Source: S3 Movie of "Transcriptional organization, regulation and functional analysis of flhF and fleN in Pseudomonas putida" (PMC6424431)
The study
The authors study a gene cluster of the soil bacterium Pseudomonas putida that includes flhF and fleN, coding for two nucleotide-binding proteins linked to flagella. They delete one or both genes and test gene expression, flagella, motility, surface attachment and biofilm formation. Wild-type P. putida swims with a tuft of flagella at one cell pole.

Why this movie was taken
It is one of four movies comparing how cells move near a surface: wild type (KT2442), ΔflhF, ΔfleN and the double mutant. This one shows the ΔfleN mutant (strain MRB71, a complete unmarked deletion of fleN in KT2442). It is a single-panel grey video from a light microscope; no fluorescent marker or dye is mentioned, and the small bright and dark bodies are individual bacteria. The black side bars are only a border. Frame interval, total duration and scale are not given, and about half of the 895 frames in the file are repeats.

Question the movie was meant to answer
How do ΔfleN cells move near a surface, in terms of speed, stops, changes of direction and shape of the path?

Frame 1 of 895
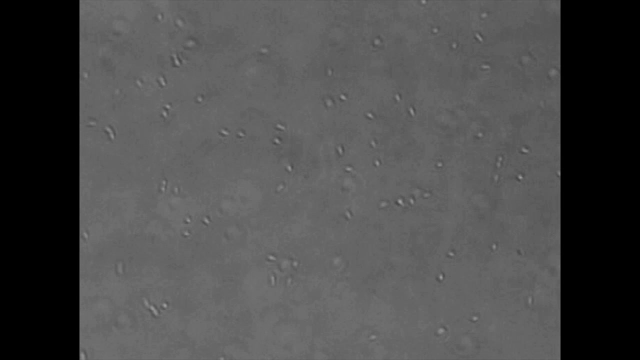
These are short, rod-shaped P. putida cells near a surface, each normally driven by a tuft of rotary flagella at one pole. In other work on this species, the tuft can push, pull or wrap around the body, and switching motor direction makes the cell reverse or turn. Close to a wall, the drag on the counter-rotating body and flagella commonly bends runs into arcs.

FleN is a MinD-like ATPase. In P. aeruginosa it restrains the flagellar master regulator FleQ, and losing it gives cells too many flagella. If the same holds here, ΔfleN cells probably carry crowded tufts whose filaments may coordinate poorly, so the movie tests whether they still propel themselves, and how they stop, turn and curve.

At the start, several dozen cells lie in or near the focal plane, scattered singly with a few loose groups. Some show as elongated rods and others as compact spots, probably rods tilted toward the viewer. A few elongated bodies look paired end to end, either dividing cells or close neighbours, while faint, blurred discs are probably cells at other depths. The mutant therefore reaches the near-surface zone, but one still frame cannot separate swimmers from attached or drifting cells. Flagella are not resolved.

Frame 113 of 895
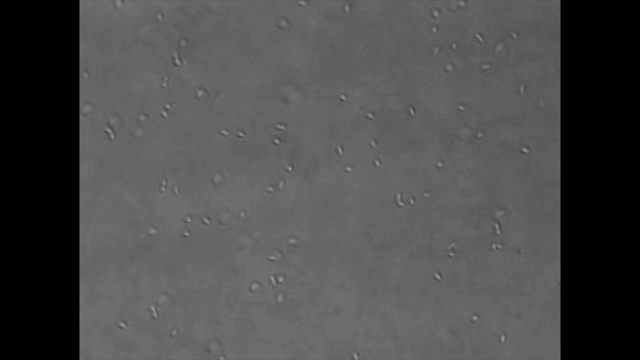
The ΔfleN population splits into two behaviours: cells held at the surface and cells swimming through. Roughly half of the in-focus cells, including the scattered pairs near the centre, keep their positions throughout, so they are probably attached by a pole, body or flagella. Around them, other cells cross the field in all directions, most by about one body length per distinct image, and blur or sharpen as they change depth. Movement this fast and this varied in heading fits active propulsion rather than flow or diffusion, so losing FleN does not abolish swimming. At least one swimmer on the right stops and backs out along the way it came, as a motor reversal would produce.

One surface capture can be followed. In the right half, an elongated body, perhaps a dividing cell, comes into focus beside a held cell, swings through several angles over a few images, then locks at one angle and stays. It probably stuck by one point first and gained a firmer hold after. In the nearby row of cells, a rod beside an anchored neighbour repeatedly changes angle, lying straight, then bent into a V. It is probably pivoting on one attached end, driven by its flagella or by thermal motion.

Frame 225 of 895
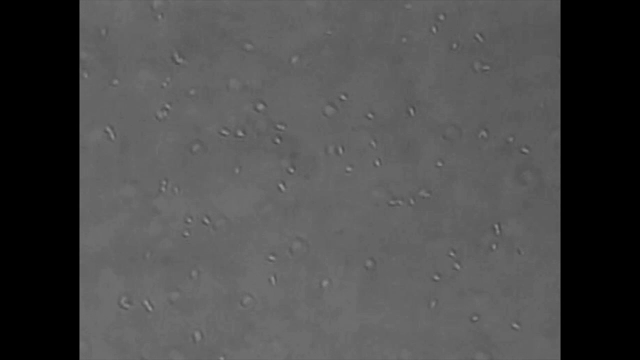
The two behaviours persist, and the turnover is plainly swimming. Many attached ΔfleN cells, including the small cluster of three near an end-to-end pair, hold their places while others pass among them. A blurred cell below the cluster, out of focus and so probably off the surface, shifts only about three body lengths over the whole interval, while in-focus swimmers cover that distance in a few images. Flow would have carried both, though flow can vary with depth.

Path shapes differ between swimmers. Near the right edge, one cell curves through about half a circle of a few body lengths' radius, as expected when wall drag on the counter-rotating body and flagella bends a run. Nearer the centre, another moves one way, then turns back sharply within a few images, probably a motor reversal.

An elongated body near the lower left, probably a dividing cell or a joined pair, stays within about a body length yet points in widely different directions, from nearly upright to sideways and back. It is probably loosely tethered and turned by its flagella, although thermal motion could contribute. The bent pair in the right-hand row also keeps reorienting, now lying flat.

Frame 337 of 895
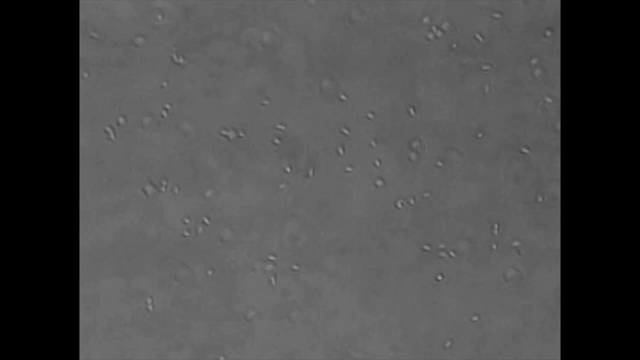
Some ΔfleN cells now linger briefly at the surface, between the extremes of lasting attachment and passing through. Below the right-hand row, and beside a held cell above it, a cell appears, keeps nearly the same position for a while, then is gone. Such short stops by swimmers could come from weak adhesion or a motor pause. These departures, amid many cells that stay put, suggest that surface contact is often reversible. Near the lower right, another cell slows beside two held cells and is at most a body length or two from rest by the end, perhaps the start of a longer stay.

The pair in the row keeps swinging, from flat to diagonal, nearly flat again, then tightly hooked, so its attachment still allows pivoting. The lower-left elongated body, by contrast, turns upright and then holds that angle, perhaps because a second contact has formed or its flagellar drive has lapsed. Near-surface crowding at the upper right may be chance overlap.

The swimmers keep mixing path shapes: most run about a body length per distinct image on straight or gently bent paths, while one at the upper right stops and turns back down at an angle to its approach.

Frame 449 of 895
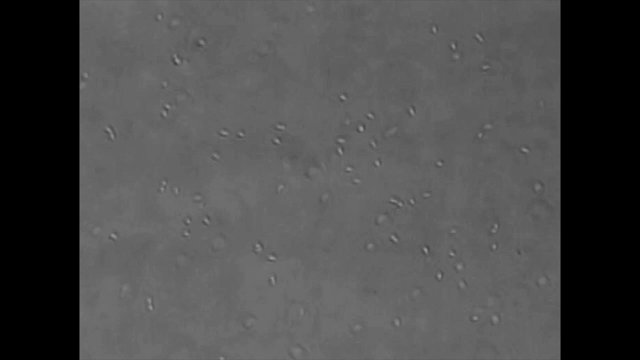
The held ΔfleN population is exchanging members: one long-held cell leaves while newcomers settle. Left of centre, a cell that pivoted in place through the first half slips away within a few images, so even a sustained contact can break. Just up and left of the anchored pair below the cluster of three, a slow-moving cell creeps in, stops and then stays put, the clearest capture in this interval. At lower right, another recent arrival first swings about one point, then locks at one angle. Swinging before locking suggests that a one-point contact gains a second anchor.

Suspended cells that hardly travel are also present. Two blurred bodies left of centre and below it, probably off the surface, shift by only about a body length while swimmers come and go around them. They are probably stalled or non-swimming cells drifting by diffusion.

The rod just below the lost cell stays but lingers at two angles before sweeping round faster near the end, as if on a single tether whose flagellar drive pauses and resumes. The right-hand pair opens from its hook into a diagonal line, and the lower-left body remains nearly upright. A swimmer near the top centre reverses abruptly, heading back up and left.

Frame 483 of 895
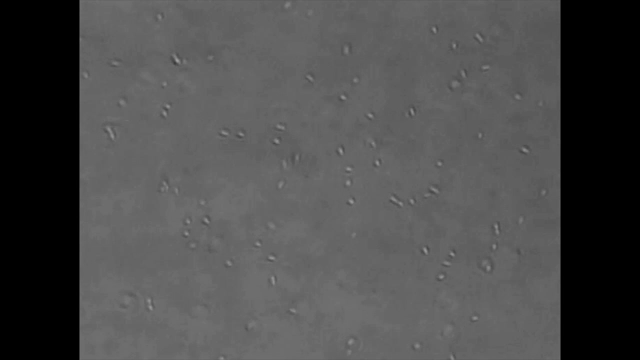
A ΔfleN swimmer traces most of a circle just above the cluster of three, a path that reveals its closeness to the wall. It turns steadily about a centre three to four body lengths away, covering about a body length per distinct image. Near a surface the cell body and flagella counter-rotate against unequal drag, which bends a run into such a circle. The swimmer therefore keeps a working flagellar drive without FleN.

Two blurred bodies at the lower left, probably suspended, barely shift over the same time. Diffusion and flow shared by both groups do not explain this contrast.

The tethered rod left of centre turns sideways, upright, sideways, then upright again, and nearly all its image-to-image steps go the same way round. Sustained rotation in one sense is not expected from thermal rocking, so flagellar torque probably turns it about its attachment. The right-hand pair lies flat briefly before returning to a diagonal. The lower-left elongated body stays upright, so its firm hold persists.

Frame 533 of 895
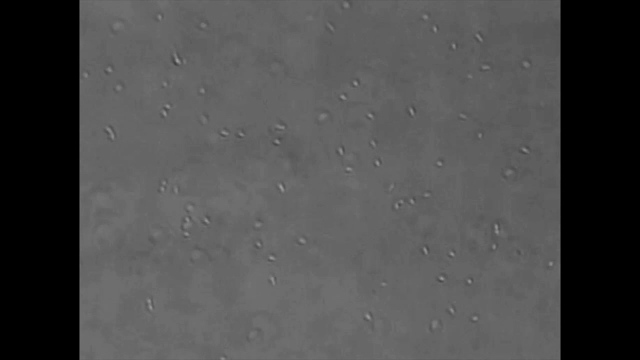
The ΔfleN swimmers span a wide range, from a creeping cell to a fast tight circler. Near the upper right, a swimmer curls through roughly three quarters of a circle only about three body lengths in radius, then continues upward. That curl is tight enough that wall drag on a working flagellar drive explains it better than rotational diffusion.

At left, a much slower cell creeps from the end-to-end pair to the cluster of three and ends against it, advancing only about a third of a body length per distinct image on a nearly straight path. A blurred neighbour moves the same way for part of the time and then veers off, while another suspended body farther below hardly shifts. This could be weak or intermittent propulsion, although local drift at that depth could contribute. It should not stand for the many swimmers that cover a body length per image.

The right-hand pair swings from a diagonal through upright to the opposite tilt, so its attachment still pivots. The tethered rod left of centre also keeps reorienting, while the lower-left body remains upright.

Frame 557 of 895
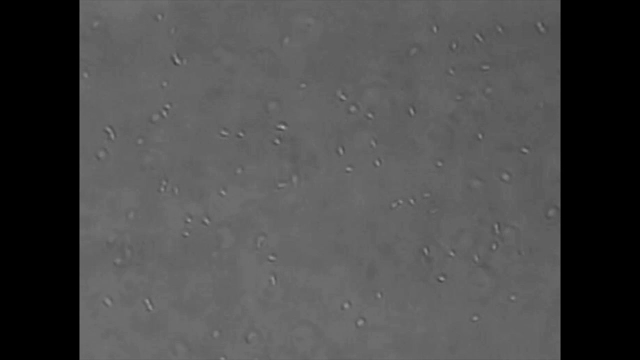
Several mobile ΔfleN cells can be followed, and they travel in different directions. Near the centre, one passes close beside a held cell, then slows and lingers just beyond it. A blurred body nearby sharpens as it crosses several body lengths sideways toward the anchored pair left of centre, probably an off-surface cell approaching the surface; it ends overlapping that pair, so docking cannot be confirmed. A third closes on a held cell at lower left, after which only one body remains and it blurs, suggesting that at least one cell lifted off.

These diverging paths argue against uniform flow. The steady runs also outpace the drifting suspended bodies several-fold, so diffusion cannot account for them.

The tethered rod left of centre turns progressively from diagonal through upright to nearly sideways, and does so more slowly than in the previous interval. Its flagellar drive has probably weakened for now rather than its tether changing. The lower-left body only rocks slightly, so its hold is firm but not rigid.

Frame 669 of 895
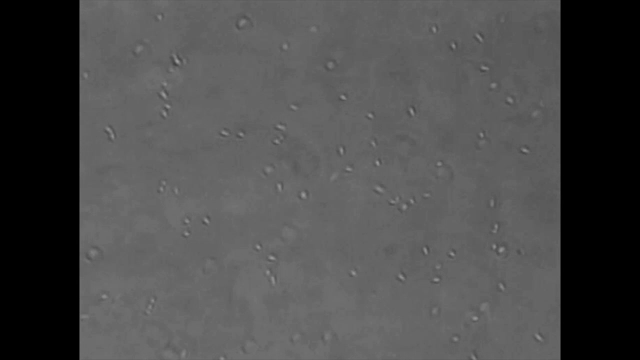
Most ΔfleN cells that touch the held residents do not stay. At the anchored pair below the cluster of three, one swimmer skirts the lower member, curves up past the upper one, then comes back and slides along the lower member again as the interval ends. The cell already settled just up and left of that pair keeps its place throughout, so a touch in the same spot can lead either to a lasting hold or to none. Whether a cell sticks probably depends on how its pole or adhesins meet the surface, which cannot be seen here.

Free runs again include strong bends. At upper right, a swimmer turns through about half a circle or more, roughly five body lengths in radius, as wall drag would produce.

The lower-left body pivots from one tilt through upright to the opposite tilt, so its hold still allows swinging. The gradual swing could reflect weak flagellar torque or thermal motion. The tethered rod left of centre holds similar angles for a while, then resumes faster sweeps, and alternates between faint and sharp, suggesting that it also tips in depth.

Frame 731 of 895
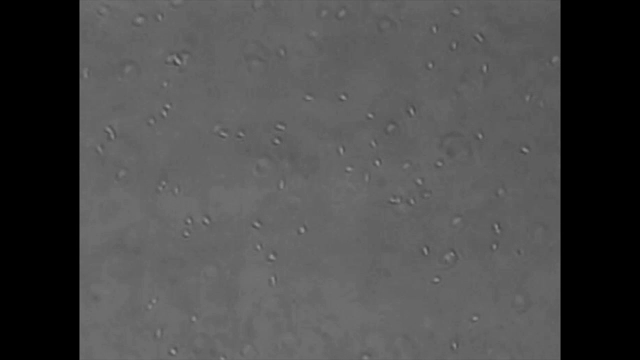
The ΔfleN cells show how brief a surface encounter can be beside the same anchored pair. A swimmer slides from the upper to the lower end of the pair's lower member within a few images and carries on out of view. A second then comes up from below, passes round the outside of the pair and leaves over its top. Neither is held, whereas the resident just up and left of the pair never moves. Near-wall swimming can bend a path round an obstacle, so such skirting need not involve adhesion.

At upper right, a cell held since the start begins to pivot in the last few images, swinging from nearly flat to upright. Its anchoring has probably loosened to a single point, or its flagella have resumed driving it.

Nearby, another swimmer curves through about half a circle. Near the anchored body at upper left, blurred bodies gather and end close against it; this could be real contact or overlap at different depths.

The tethered rod left of centre swings from upright to sideways, through diagonal and back to upright, so its attachment remains a pivot. The lower-left body only leans a little further over.

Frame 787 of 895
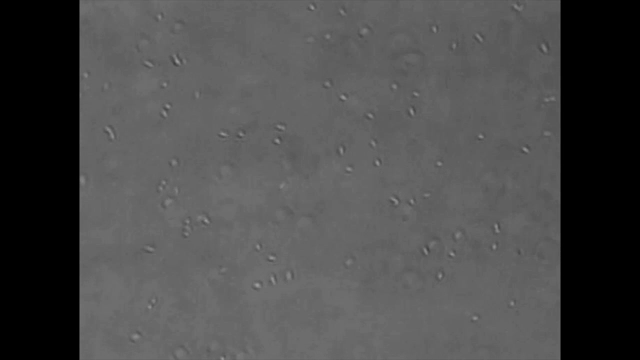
A ΔfleN cell held at the upper right since the start lets go, the clearest detachment in the movie. Having already swung upright, it tilts, slips off and moves down several body lengths, slows almost to a stop for a few images, then heads away up and to the right. The swing before release suggests that contacts were lost one after another until its flagella could pull it free. The later change of heading fits a motor pause or reversal, so a long-held cell can keep a working drive.

Beside the elongated held rod at lower right, a blurred, ringed body drifts off and uncovers a cell that had been held there all along. Just below it, another resident stays within about a body length but swings from flat to upright, as expected for attachment at one point.

Around the anchored pair below the cluster of three, successive visitors pass without displacing it. The bodies gathered at the upper-left anchored cell mostly disperse, so that contact was transient or only overlap. A swimmer near the top edge comes up, turns back and leaves downward. The tethered rod and the right-hand pair keep reorienting.

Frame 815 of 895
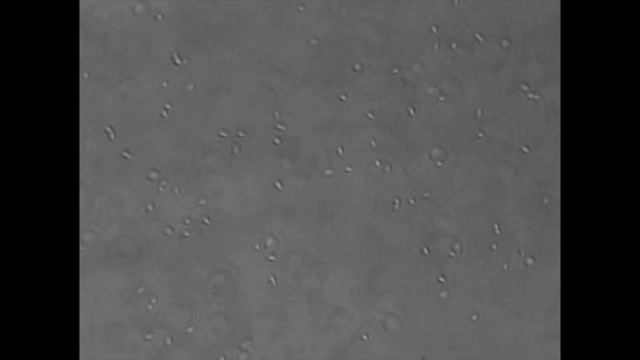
ΔfleN swimmers now show both extremes of path shape, near-circles and long straight runs. At upper right, one closes almost a full circle some four body lengths in radius, and near the top centre another is well round a similar loop, both turning in the same sense. Wall drag on counter-rotating body and flagella explains such loops, so these cells are swimming close to the surface.

Two others go nearly straight in opposite directions. One leaves the end of the small cluster left of centre and runs rightward past the tethered rod, more than a body length per distinct image. It blurs partway, then sharpens near held cells in the centre, so it probably changes depth before returning toward the surface plane. The other enters from the right, skirts a held cell and moves steadily leftward. It then spreads into a blurred ring and slows above another held cell, suggesting departure from the focal plane. Such sustained, opposed progress is hard to explain by diffusion or uniform flow.

The cell captured beside the anchored pair stays put, while the row pair swings from flat to upright.

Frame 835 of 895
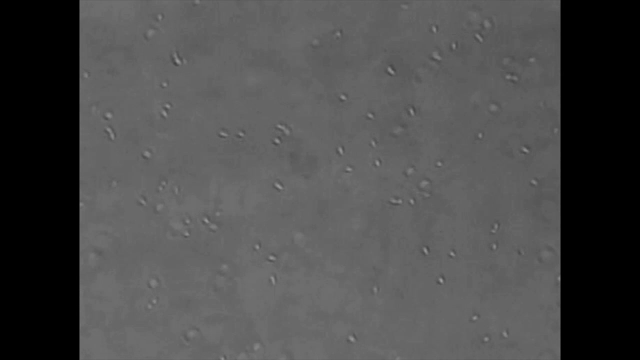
The mobile ΔfleN cells keep making long runs at a steady pace. A cell passing a held central cell heads down past the left end of the row and on toward the lower field, covering more than a body length in each distinct image with no clear slowing, stop or reversal. It passes close to both without being caught, so its drive outlasts these encounters.

The rightward runner continues too. It slides past two held cells in the centre and goes on above the row, more than thirty body lengths from its start on a nearly straight path. Close contact therefore need not lead to adhesion. By contrast, the loop near the top centre continues round smoothly, and at left another swimmer curves through half a circle. Straight runners are probably a little farther from the wall, or held less parallel to it, than the circling cells.

The tethered rod left of centre twice goes from sideways through a diagonal to steep, then sideways again, nearly always turning in the same sense. This persistent direction favours flagellar rotation over thermal rocking. The captured cell beside the anchored pair remains held, while the row pair swings from upright to flat.

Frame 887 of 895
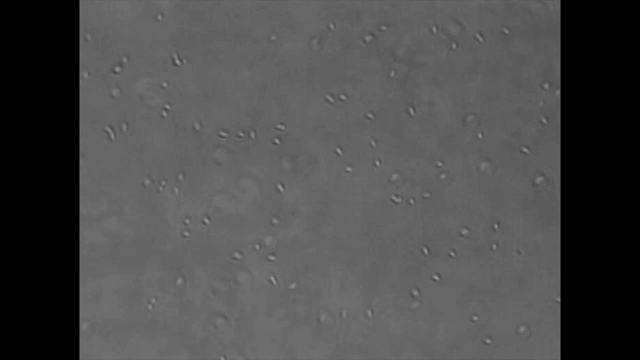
A mobile ΔfleN body reverses, and the turn itself can be followed. At upper right, a double-length body, probably a dividing cell or joined pair, moves rightward at less than half its length per distinct image and slows to a halt. It then backs up and to the left without swinging its body round, faster than it came, and blurs past held cells as it probably leaves the focal plane. Backing out along the body axis is what a motor reversal would produce. Speed changes on reversal are also known in wild-type P. putida [PMC5711944], although flagella are not resolved here.

Circling continues nearby: two swimmers toward the top trace nearly whole loops about four body lengths in radius, both in the same sense, so near-wall curvature can be strong. A ringed body at the far right moves up and then slightly back, but diffusion could explain that.

The tethered rod left of centre keeps turning in one sense, about one full turn every eight distinct images, so its motor probably runs steadily now. The row pair swings from flat to steep and back. The captured cell beside the anchored pair remains held while visitors keep changing, so adhesion and swimming coexist without FleN.

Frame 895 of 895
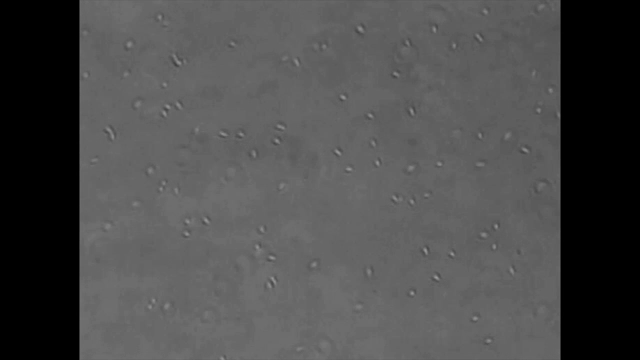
Several ΔfleN cells end the movie with trackable runs in different directions, and some paths bend. At the far right, a rod moves up and left past other cells, then turns gradually upward and slightly rightward, more than a body length per distinct image. This gentle arc fits hydrodynamic drag near a wall, though rotational diffusion could also bend so short a path. Near the top centre, the circling cell is bringing its loop almost to a close. Another cell leaves the side of a held cell and runs rightward at roughly a body length per step, its long axis aligned with travel. A blurred neighbour moves diagonally upward and sharpens as it probably nears the focal plane.

Below centre, a rod slides toward a held rod and ends beside it, too late to distinguish capture from a passing touch.

Most anchored cells stay put. Losing FleN therefore appears compatible with both swimming and adhesion, though how often cells stop or reverse relative to wild type remains open.

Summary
*P. putida* swims with rotary flagella at one pole, and near a surface a cell can swim, touch, stick by one point or detach. No time scale is given, so I use frame numbers. Without FleN, about half of the roughly 90 visible cells hold their places throughout, including the cluster of three at left. The rest mostly swim among them, in all directions, while a few blurred bodies barely drift, so flow and diffusion do not explain the movement.

Held cells exchange slowly. Newcomers are captured at right (57–79), at lower right (about 325–401) and beside the anchored pair below the cluster (425–441). One held cell leaves left of centre near 397, and another at upper right pivots, then swims off (727–763). Most visitors touch and go. Several held cells pivot, including the row pair, the tethered rod and the lower-left body.

Swimmers run straight, curve, circle and turn back throughout, with near-complete circles clearest at 449–485, 491–523 and 765–895. Flagella themselves are never resolved.

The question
ΔfleN cells do swim near the surface. Typical speed is about one body length per distinct image; physical speed is unknown without a time scale. Stops range from brief lingering (281–313) to lasting capture. Abrupt turn-backs recur, for example at 97–115 and 377–389, and one double-length body backs up without turning round (851–883), probably a motor reversal. Paths vary: of 112 cleanly followed runs, 49 turned less than 30°, while 19 bent through more than 90° on a radius under about eight body lengths. The tightest loops have radii of three to five body lengths. Bends go either way round about equally often. In the wild-type movie nearly all in-focus cells are held, and the few swimmers move at a similar step per image; cell density, timing and scale are not known to match, so no difference can be assigned to loss of FleN. In *P. aeruginosa*, ΔfleN swimming is reduced but not abolished, and some cells keep wild-type runs [PMC13556257].

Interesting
1. ΔfleN swimmers curve in both senses (28 runs each way), whereas in the double-mutant movie most arcs turn one way. In wild-type *P. putida*, pushing cells curve one way near a wall and pulling cells the other, with pullers seen less often [PMC5711944]. ΔfleN cells may pull more often, or cells away from the wall may mix in. Confidence is high for both senses, low for the cause. Test: stain flagella and score push, pull and wrap against curvature at a known depth.

2. The tethered rod left of centre turns almost always one way at 449–483 and 787–887, but lingers or slows at 337–410 and 545–600. Persistent direction suggests motor torque with pauses. Confidence is moderate for torque, low for the cause of pauses. Test: record rotation at high speed, before and after collapsing the ion gradient that powers the motor.

3. The cells captured at right and lower right pivot before locking (57–79, 341–401), and one pivots before release (727–739). Attachment may pass through a one-point state in both directions. Confidence is high for these events, low for generality. Test: measure pivoting and residence times in ΔfleN, wild type and adhesin mutants.

